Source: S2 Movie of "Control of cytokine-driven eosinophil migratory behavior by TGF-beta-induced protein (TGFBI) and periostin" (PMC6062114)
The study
The authors purify eosinophils from the blood of donors with allergy, with or without mild asthma, stimulate them with cytokines of the IL-5 family, and compare their adhesion and motility on two related matrix proteins, periostin and TGFBI, coated at different concentrations.

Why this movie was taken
It is one of four movies comparing the two proteins at two coating concentrations (5 and 10 µg/ml). Here the glass was coated with the longest periostin splice variant (PN-L) at 10 µg/ml, then blocked with serum. Cells were in medium with 10% serum and 50 ng/ml IL-5. Single panel, label-free differential interference contrast (DIC), grey only, no fluorescent marker; 63x oil objective, temperature and CO2 controlled. The methods give five-minute videos at 1 frame/s, which fits the 301 frames; the caption places it 20–35 min after IL-5, exact start not given. No clock is printed. Scale bar 25 µm.

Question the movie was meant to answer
What shapes do IL-5-treated eosinophils take on this coating, how are their contents arranged, and do they move, and how?

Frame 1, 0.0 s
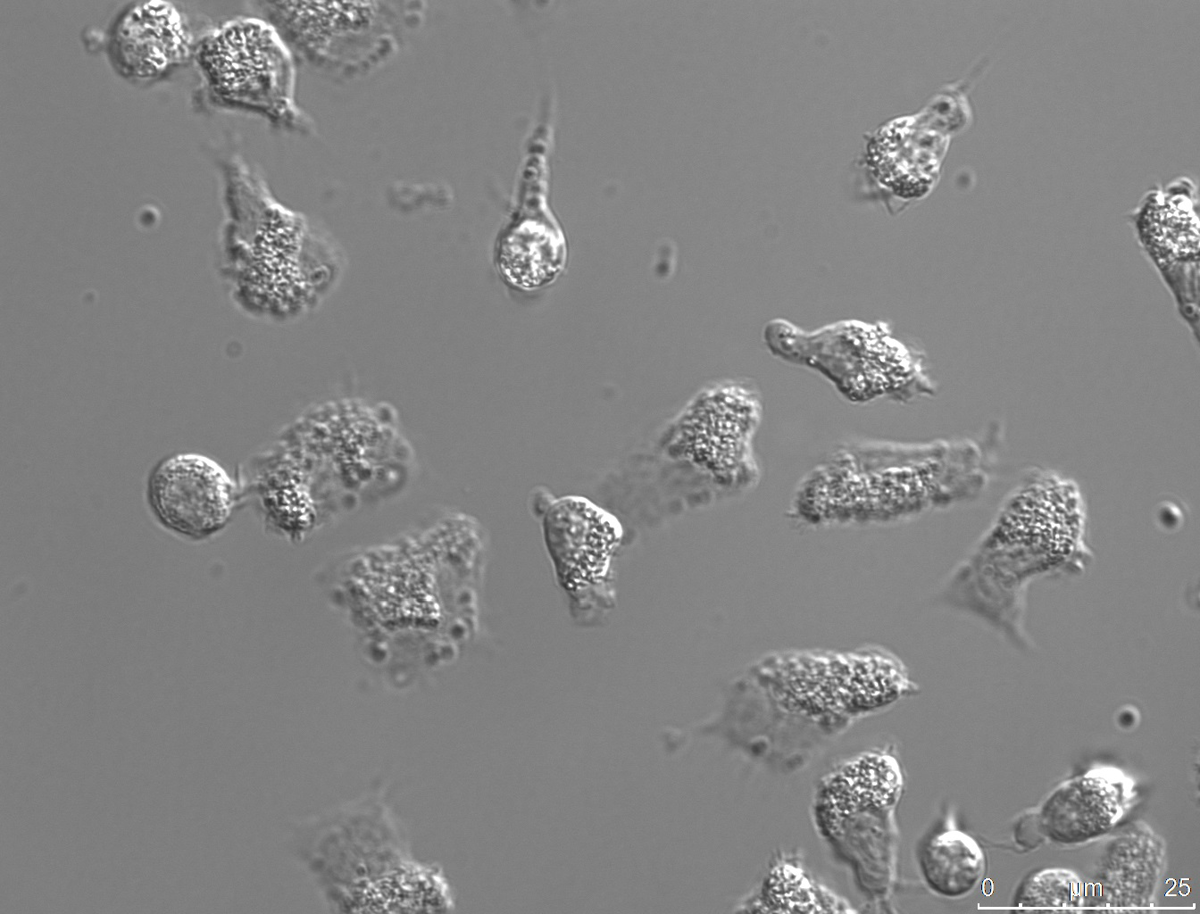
The cells are human eosinophils, blood granulocytes packed with secretory granules and carrying a nucleus usually split into two lobes. IL-5 primes them: in other work it activates the integrin αMβ2, which binds periostin, and drives them to polarise, with granules gathered in one compartment and the nucleus displaced into a protrusion called a nucleopod. Crawling normally requires actin to push out a thin lamella, new integrin contacts to grip the matrix, and myosin to retract the rear. The experiment asks whether the cells can balance grip and release on a dense periostin coating.

By this first frame, 20 min or more into IL-5, most eosinophils have already adhered and become asymmetric, though not uniformly. Several have flattened, with coarse granules crowded into a thick body beside a thin, granule-poor sheet, as in the close-up. Others are compact with a narrow extension: one pear-shaped cell draws out a long, beaded tail, and another carries a smooth knob, possibly a nucleopod, though DIC alone does not identify the nucleus here. A few remain round and are probably weakly attached. Fine spikes at some edges could be retraction fibres or filopodia. A still frame cannot show which sheets lead and which tails trail.

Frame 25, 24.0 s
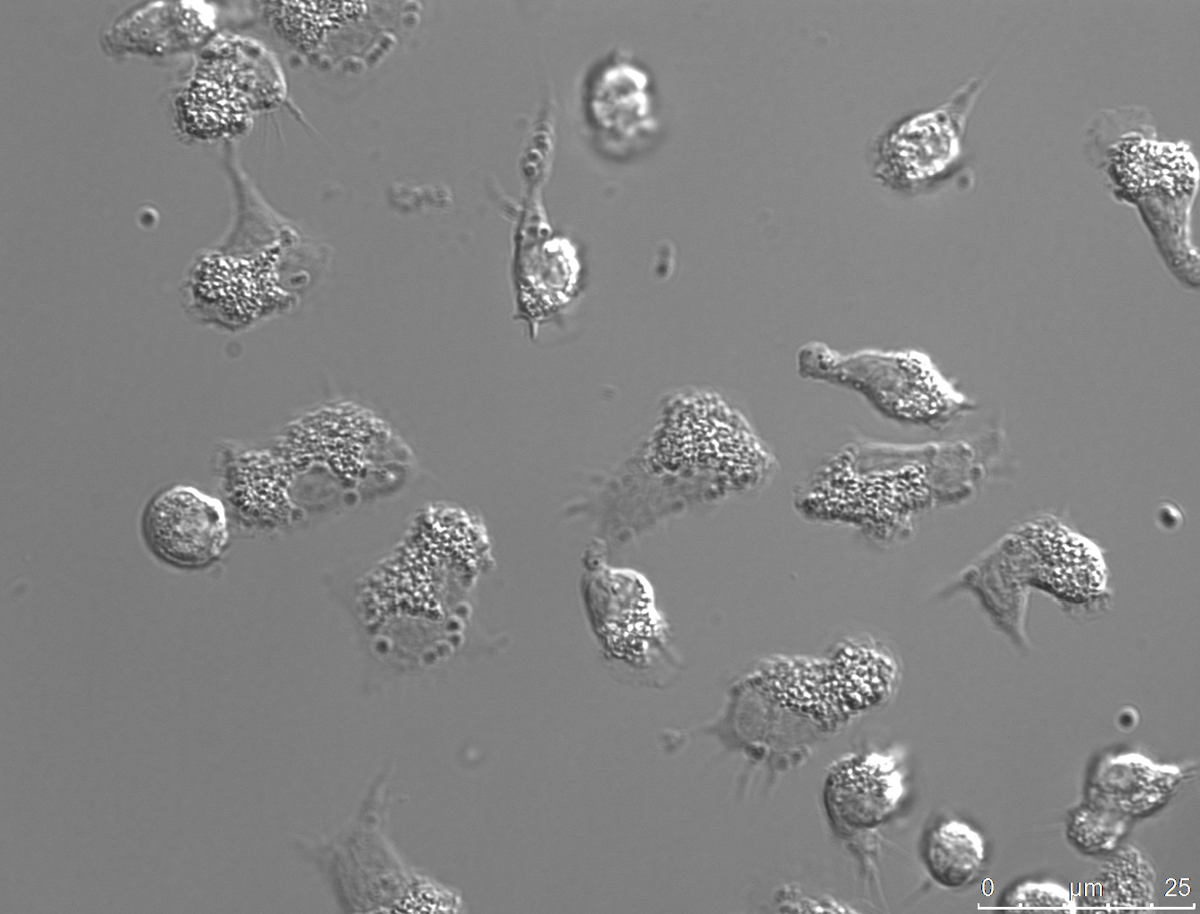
The eosinophils are crawling, and many lead with the granule-rich body while a thin or narrow rear trails. The compact cell beside the central spread one advances about 8-10 µm in 24 s, roughly 20 µm/min, with a sheet ahead and its small knob behind. The smooth-knobbed cell travels more slowly, also knob last; the knob holds small vesicle-like spheres, so it looks more like a uropod than proof of a nucleopod.

Rear adhesion limits other cells. The fork-tailed cell shifts its granules forward while both tail tips stay put, and another draws its rear into a long strand. Forward pull is probably outrunning integrin release there, with myosin tensing the tail. So several granule-poor sheets are stretched rears, although the cell at the right margin extends a thin lamella ahead of its granules.

The most spread cells mainly rearrange granules in place. The round cell shifts without spreading, and a newly arrived cell drifts into focus, probably still weakly attached.

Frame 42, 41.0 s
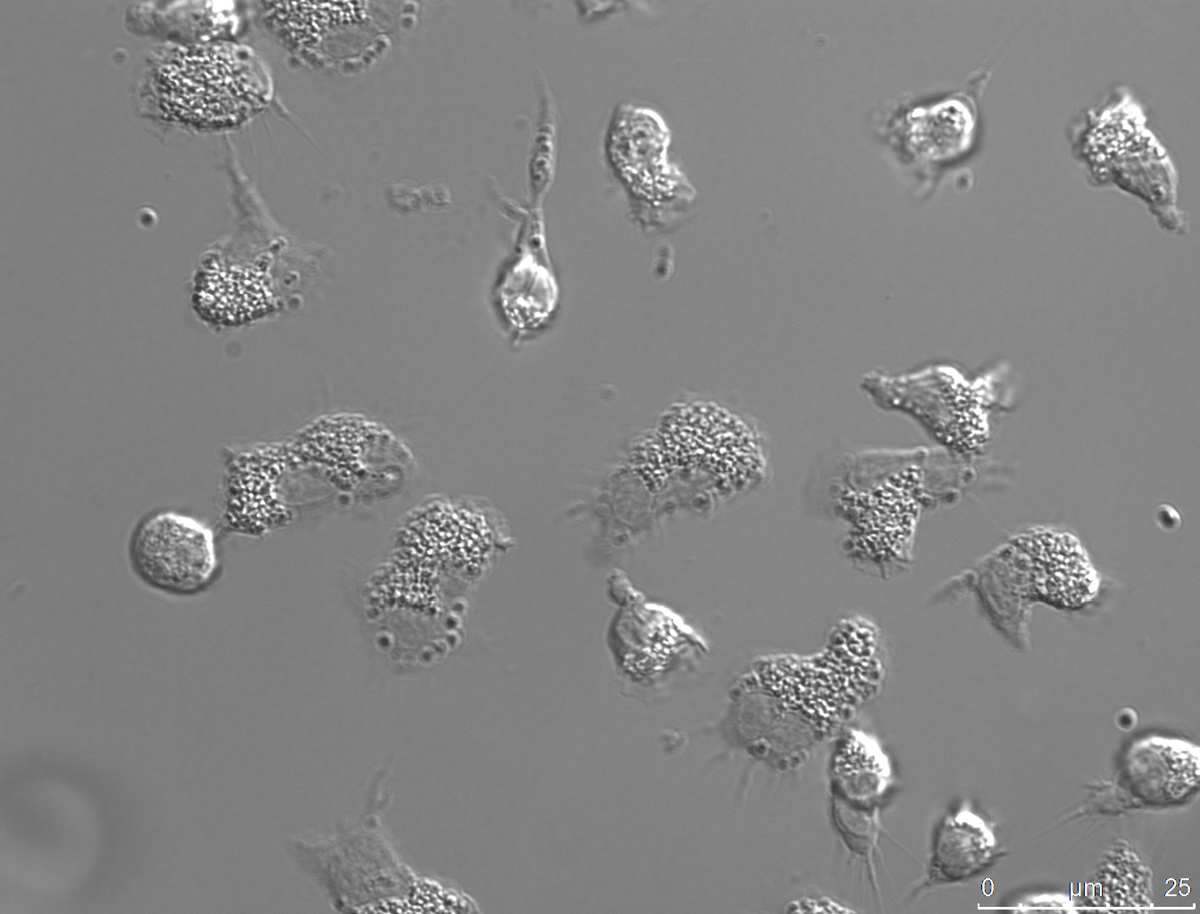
Eosinophils keep crawling, and some now release the rear that earlier held them. The smooth-knobbed cell draws its rear forward about 6-7 µm in 17 s (roughly 23 µm/min), while the knob shrinks to a narrow tip; this favours a contractile uropod over a nucleopod, since a nuclear lobe would be unlikely to disappear so fast. Its front ruffles and widens into two lobes on nearing its neighbour. The right-margin cell likewise shortens its tail by several micrometres while its front gains little, probably through myosin contraction and integrin release.

The newly arrived cell settles into focus, pushes out a thin ruffled sheet and moves granules to its base within seconds, so it polarises quickly once it engages the surface.

Grip still wins elsewhere. The fork-tailed cell stalls with both tips fixed, and the long-tailed cell's body advances while its beaded tail stays anchored. In the spread cell below the knobbed one, granules stream into a new lobe, leaving a clear sheet behind, so granule flow can lead a turn.

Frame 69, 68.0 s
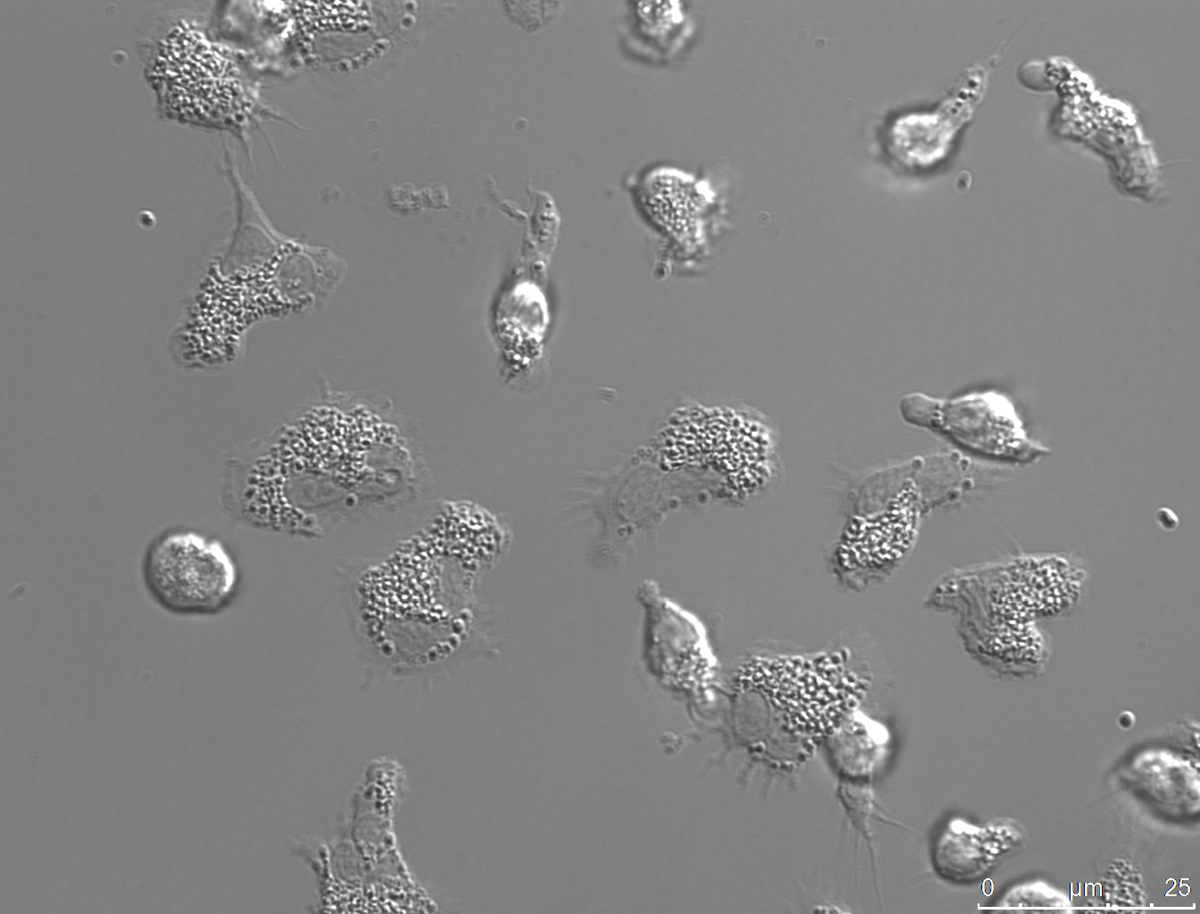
The eosinophils are repolarising as well as crawling. In the fork-tailed cell, granules spread from the still-full main lobe into the lower prong, which from about 58 s broadens into a thin sheet and advances about 3 µm, while the other prong keeps only a few vesicles; the cell near the lower margin likewise packs granules into its formerly thin upward process. Cytoplasm is probably flowing toward new fronts, so a prong that looked like a stuck rear need not stay one.

The long-tailed cell finally releases its rear: the tail shortens about 14 µm in 27 s while the front gains roughly 4 µm, suggesting adhesion failure under myosin tension. By contrast, the stretched cell at upper left pushes a granule-filled lobe forward with its tail tip still attached. Two smooth ovals behind its granules are probably nuclear lobes.

The knobbed cell again has a broad, smooth knob behind a constriction, so its earlier shrinkage was transient and does not rule out a nucleopod. At upper right, another cell forms a smooth, granule-free bulge at its leading end, possibly a pressure-driven bleb.

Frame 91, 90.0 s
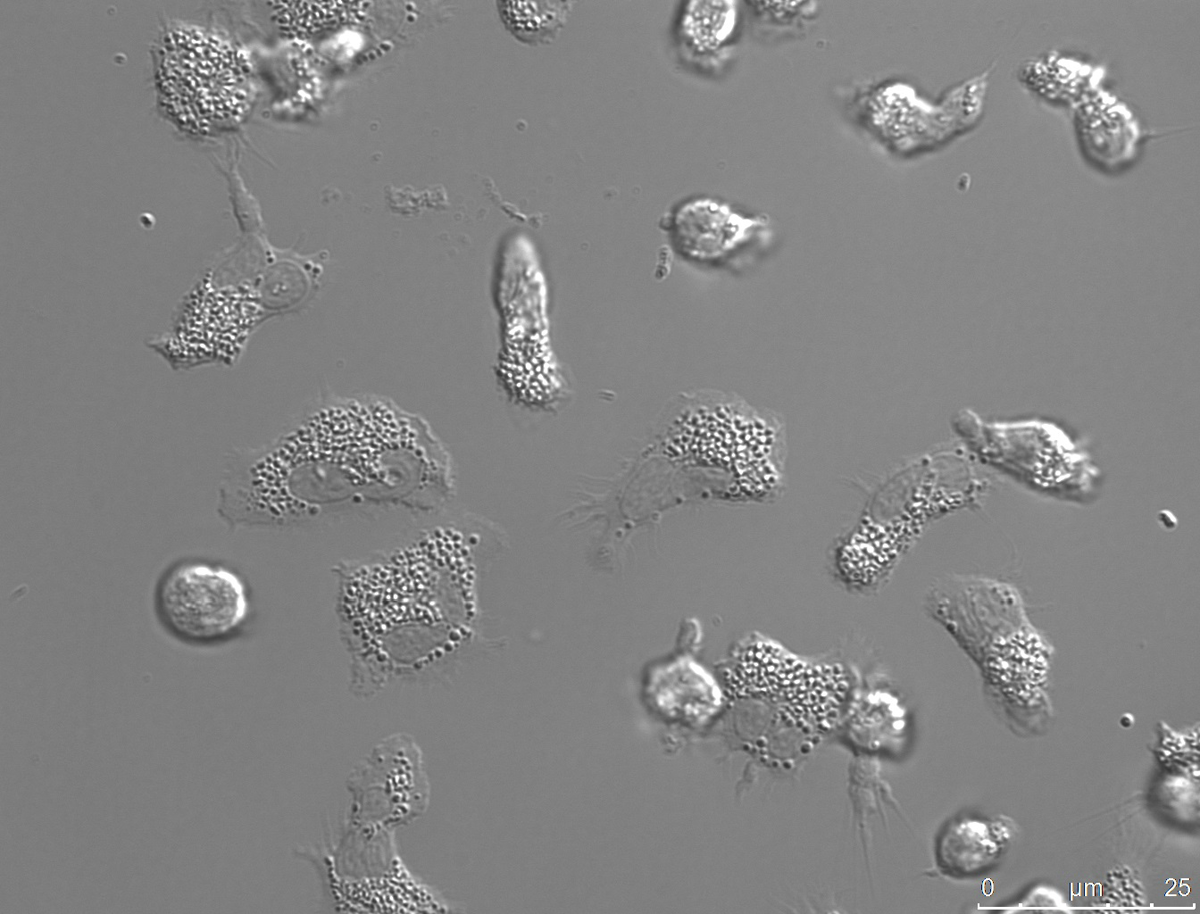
The eosinophils are settling competitions between fronts. The forked cell picks its lower lobe: granules drain from the former main lobe within about 10 s and pack behind a thin clear sheet that advances about 7 µm in 22 s, while the losing side becomes a granule-poor rear with faint ovals, probably nuclear lobes, and draws out retraction fibres. Actin growth probably persists at one front while contraction empties the other.

The long-tailed cell draws its rear in another 5 µm and becomes a compact column, leaving a beaded strand on the coating. The strand began as a side branch of the tail that stayed stuck as the tail slid past, so it is probably torn membrane and release can mean breaking the tail as well as unbinding integrins. The knobbed cell translocates about 6 µm, front and knob together, showing coordinated grip and release. In contrast, the stretched upper-left cell's tail thins without letting go.

Granules stream back past a probable nucleus in the cell beneath the knobbed one, with little net movement. At upper right, the smooth bulge vanishes without that end advancing, which fits a transient bleb better than a leading front.

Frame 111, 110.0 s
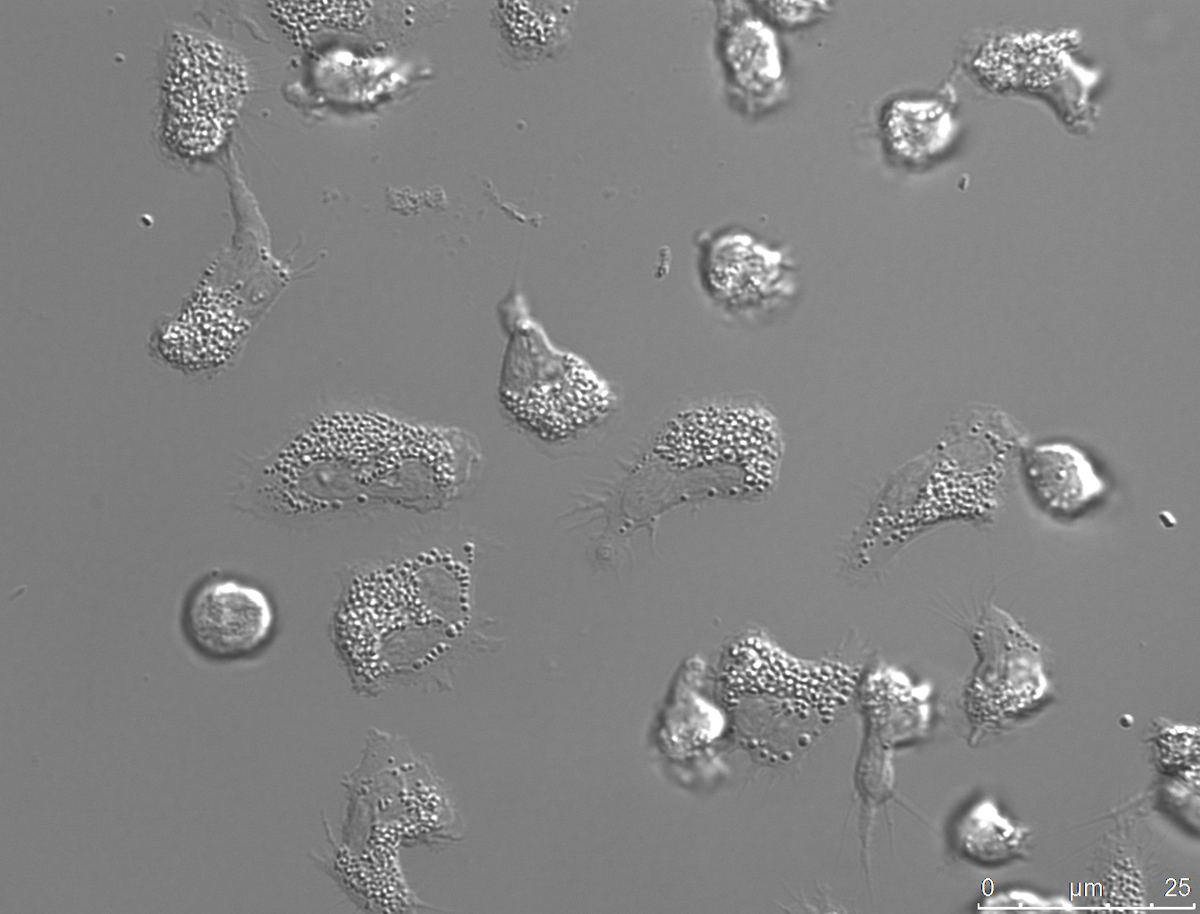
Contraction and repolarisation now compete with crawling. The former long-tailed eosinophil resolves this productively: its granule-rich front fans out and gains about 4-5 µm behind a thin sheet, while its narrowing rear is drawn in roughly 9 µm, so myosin-driven retraction and protrusion are probably working together. The knobbed cell instead absorbs its knob and rounds into a tall body, probably losing much of its contact with the periostin coating.

Beneath it, the spread neighbour reverses: granules leave its lower lobe, which becomes a sparse tail, and a clear sheet extends about 5 µm from the opposite end. The cell to its lower right loses the clear sheet ahead of its granules and pulls in its ridged rear, leaving retraction fibres, so its winning front did not persist.

Grip still holds a tethered cell near the lower centre. Its body ruffles while the anchored stalk gains a smooth, granule-free swelling, possibly a nucleus-filled nucleopod or squeezed cytoplasm. The round cell drifts about 3 µm without spreading.

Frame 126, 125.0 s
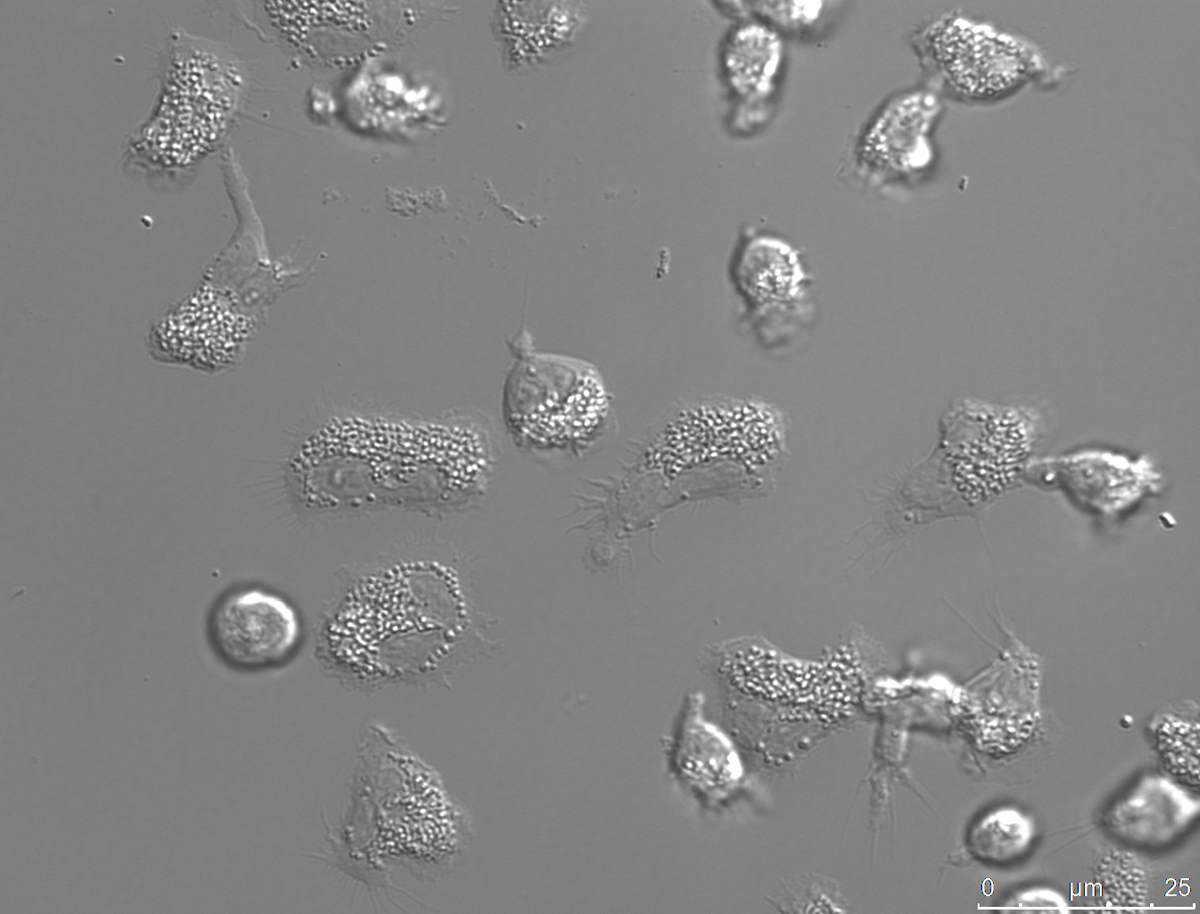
The eosinophils are now consolidating single fronts: cytoplasm moves forward and old lobes are emptied. In the spread cell that had just reversed, granules pour into its new clear sheet within about 8 s, and the old end shrinks by 5-6 µm, leaving a granule-poor rear with retraction fibres. Near the lower margin, the bilobed cell likewise drains its lower lobe and merges into one triangular body. Myosin squeezing the losing side probably drives both. At upper right, the cell that had made the smooth bulge is crawling fastest: its granule-rich front advances about 6 µm (roughly 23 µm/min) onto its neighbour's tail while its ridged rear is drawn in.

Neighbours bear on traction too. The bright, tall cell beside the reversed one stretches about 6 µm away while a narrow stalk still joins them, and the tethered cell reaches sideways until it bridges its neighbours. Its stalk stays anchored but loses the swelling, which suggests displaced cytoplasm rather than a lasting nucleopod, though a nucleus could have moved.

The former long-tailed cell draws in its rear another 5 µm with little frontal gain, rounding around a probable nucleus. The stretched upper-left cell's tail still holds.

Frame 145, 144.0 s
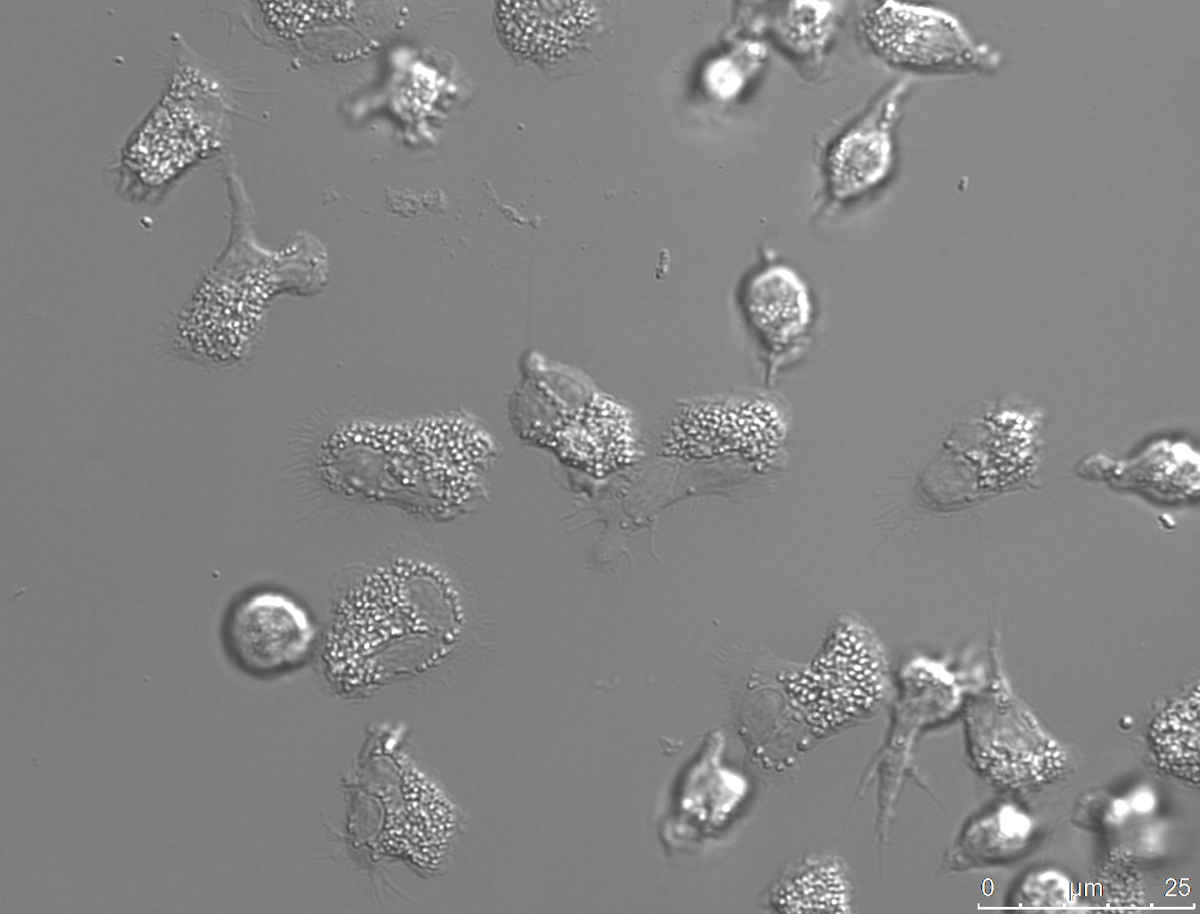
Eosinophils break their links to one another and crawl apart, most with granules ahead and a granule-poor rear behind. The bright, tall cell snaps free of the reversed one about 8 s in. Its stalk becomes a knobbed rear that follows at roughly 24 µm/min, so the link had been restraining it. The reversed cell draws in its rear about 4 µm without frontal gain, probably by myosin contraction, and its ovals now sit behind the granules.

The tethered cell loses its bridge to the spread neighbour and rounds up on its still-anchored stalk. That neighbour pours its granules into one lobe, leaving a probable nucleus in the emptied side. The former long-tailed cell fans out about 5 µm until it meets another cell's rear.

The stretched upper-left cell instead retreats about 3 µm, its tail still held. Granules fill the region where its ovals lay as a smooth side bulb swells. This could be a nucleopod carrying the displaced nucleus, though a pressure-driven bulge would look similar.

